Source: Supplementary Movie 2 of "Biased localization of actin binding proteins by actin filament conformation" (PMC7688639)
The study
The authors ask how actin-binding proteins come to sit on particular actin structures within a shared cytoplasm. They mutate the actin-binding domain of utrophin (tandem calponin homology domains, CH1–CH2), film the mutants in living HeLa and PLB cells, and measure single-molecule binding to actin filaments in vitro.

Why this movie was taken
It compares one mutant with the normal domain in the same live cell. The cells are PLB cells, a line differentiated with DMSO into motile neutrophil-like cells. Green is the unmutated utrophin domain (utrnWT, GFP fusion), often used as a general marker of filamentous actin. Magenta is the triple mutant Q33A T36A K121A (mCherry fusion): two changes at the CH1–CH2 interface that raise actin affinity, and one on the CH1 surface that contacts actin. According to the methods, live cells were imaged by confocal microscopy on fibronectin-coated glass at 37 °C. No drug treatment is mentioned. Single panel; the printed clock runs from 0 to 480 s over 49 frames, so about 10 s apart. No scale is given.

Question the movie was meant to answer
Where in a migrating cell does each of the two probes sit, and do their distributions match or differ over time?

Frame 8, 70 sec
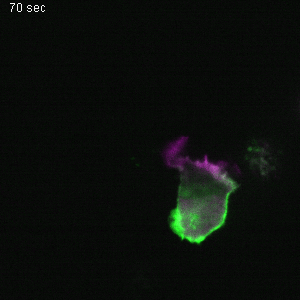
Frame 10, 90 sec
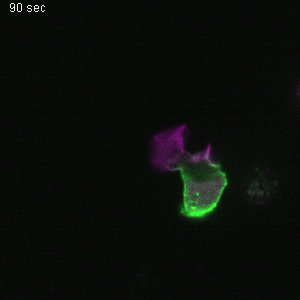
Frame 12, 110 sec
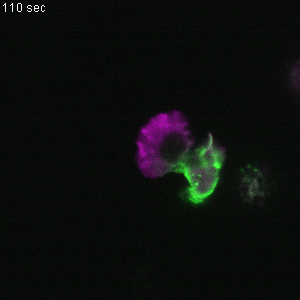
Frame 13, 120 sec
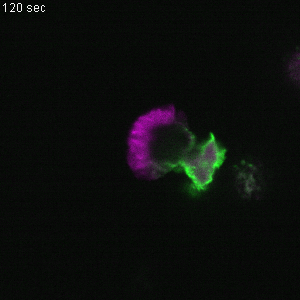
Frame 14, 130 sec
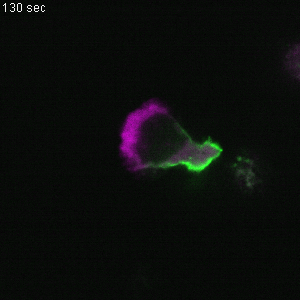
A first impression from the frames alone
One persistent spike switches from mutant-rich to utrnWT-rich in place within about 20-30 s. Seen: the spike is mutant-rich at 90-100 s, carries both probes at 110 s and is utrnWT-dominated at 120 s, with its tip still present. Inference: because the structure persists, inward flow of old cortex is a weaker explanation. Filament state (age, strain, bundling, decoration by competing proteins) or turnover within the spike may change which probe binds. It is the cleanest view of the handover that recurs on retracting edges.

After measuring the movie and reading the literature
Actin markers swap on an abandoned cell spike
On a thin spike left at a turning cell's old front, a mutant actin marker gives way to the normal marker within about 20 seconds while the spike stays in place, much as the markers trade places elsewhere in this cell.

What the movie cannot test comes first: whether the filaments in the spike are the same before and after the swap, and what causes it. There is no actin mark, no z-stack and no perturbation, and frames are 10 s apart.

The swap itself is real. On one spike beside the neck of a turning cell, the mutant share near the tip is 0.93-0.94 at 90-100 s, 0.47 at 110 s and 0.11-0.16 at 120 s. Total signal there does not fall over those last steps, the channels coincide within 0.11 pixel, and the rear cytosol keeps its mutant level. The spike is equally thin and its tip barely moves from 100 to 110 s; by 120 s it is the apex of a widening corner, so only the first half of the swap is securely 'in place'.

A second spike in the same cell partly swaps, 0.97 to 0.67 in 10 s with its tip still, then disappears. Of four linked spike pairs in the movie, two fell by 0.3 or more and two did not.

I first read this as a clock set by growth arrest, with a mutant-rich zone of fixed length behind the tip. Checks did not bear that out. The zone's length varies (over 16, about 9, about 12, about 12 pixels), an earlier slow step gave only a small fall, and the order of arrest and swap lies within one frame interval. Newly gained edge that stalls goes from 0.97 to 0.43 in 30 s, but places the edge has moved past also fall, 0.98 to 0.55; stalling adds 0.10-0.15. Time since a place was filled describes this cell better than arrest does. That is an inference: front-to-rear position changes together with age, and places behind the edge include cell-body signal.

Other movies limit the claim. With utrnΔN, 0 of 49 mutant-rich still spike pairs fell by more than 0.3. With the nesprin II domain one faint rod swapped, but a cell body soon covered the place. No other PLB movie carries this mutant.

The source paper shows the front/rear preference as single-time images and a comparison, and proposes filament conformation. Its measured myosin effect is too small, and its cofilin effect runs the other way, for dwell time alone to explain the size of the change. Inward flow of actin or cortex remains a live rival. The nearest time-resolved precedent opened is filamin and α-actinin domains sorting in Dictyostelium. What is left as new is the time course on one spike in one cell: a well-seen new case of a known kind.

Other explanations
1. Inward flow of spike actin, or WT-rich cortex drawn into the spike (about 28%). For: green enters from the base (f10-f11), nearby cortex turns green in the same interval, f13 is a widening corner. Against: at f12 the spike is still thin, tip in place, changed along its length. Not excluded; flow was not measured.

2. A different fold or a focus change (about 14%). For: hazy WT-rich zone beside the spike at f12, shape change at f13, no z-stack. Against: same place, axis and width at f11-f12; channels within 0.11 px.

3. Mutant pool drained by the new front (about 2% as sole cause). For: new-front mutant signal rises nearly 5-fold. Against: rear cytosol mutant flat at 54-62.

4. Bleaching, saturation, channel shift (about 1%). Against: checks.

5. Front-versus-rear location without a change in the filaments. For: the abandoned region is becoming the rear, and the nearby edge changes too. Against: places just behind an advancing front also lose mutant share, although those mix with cell-body signal. Not separable from age or myosin loading; overlaps with the best explanation, so given no separate share.

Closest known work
Nearest: PMC7688639 (source, opened). Same probes and cell type; static front/rear bias. Left as new: the time course on one identifiable spike, and the 10-30 s fall at newly covered places.

PMC2275727 (opened). Dictyostelium filamin and α-actinin CH-domain probes: both enter a new protrusion, then filamin is lost from it and stays at the rear. Same: two such probes sorting over time. Differs: on a new front, not on an abandoned spike.

PMC9068697 (opened). Growth-cone filopodia switch, in a graded way, between fascin-linked and cofilin-decorated actin. Same: binder identity changes along a filopodium. Differs: neurons, other proteins.

PMC6449030 (opened). Talin A domain accumulates in a retracting lobe, talin B does not; newly formed actin discussed. Differs: micropipette lobes, separate cells.

PMC11668490 (opened). Open-to-closed D-loop switch proposed to set filopodia-like bundle length; GFP-UtrCH displaced by open-D-loop antibodies. Cell-free.

PMC3192770 (search abstract only). Myosin S1 probes prefer stretched rear actin.

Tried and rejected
- A mutant-rich zone of fixed length behind the growing tip (my earlier reading): rejected, crossing at over 16, about 9, about 12, about 12 px.
- Growth arrest as a demonstrated trigger: withdrawn; an earlier slow step gave a small fall, and places the edge moved past fall nearly as far.
- A general property of persistent spikes: 0 of 49 in Movie 4, with another mutant.
- First automated spike detection in the main movie found no linked pairs and did not count; relaxed, it found the known spike and 4 pairs.
- Sole cause by pool depletion, bleaching, saturation or channel shift.
- Myosin or cofilin dwell effects as a full account: too small, or in the wrong direction.

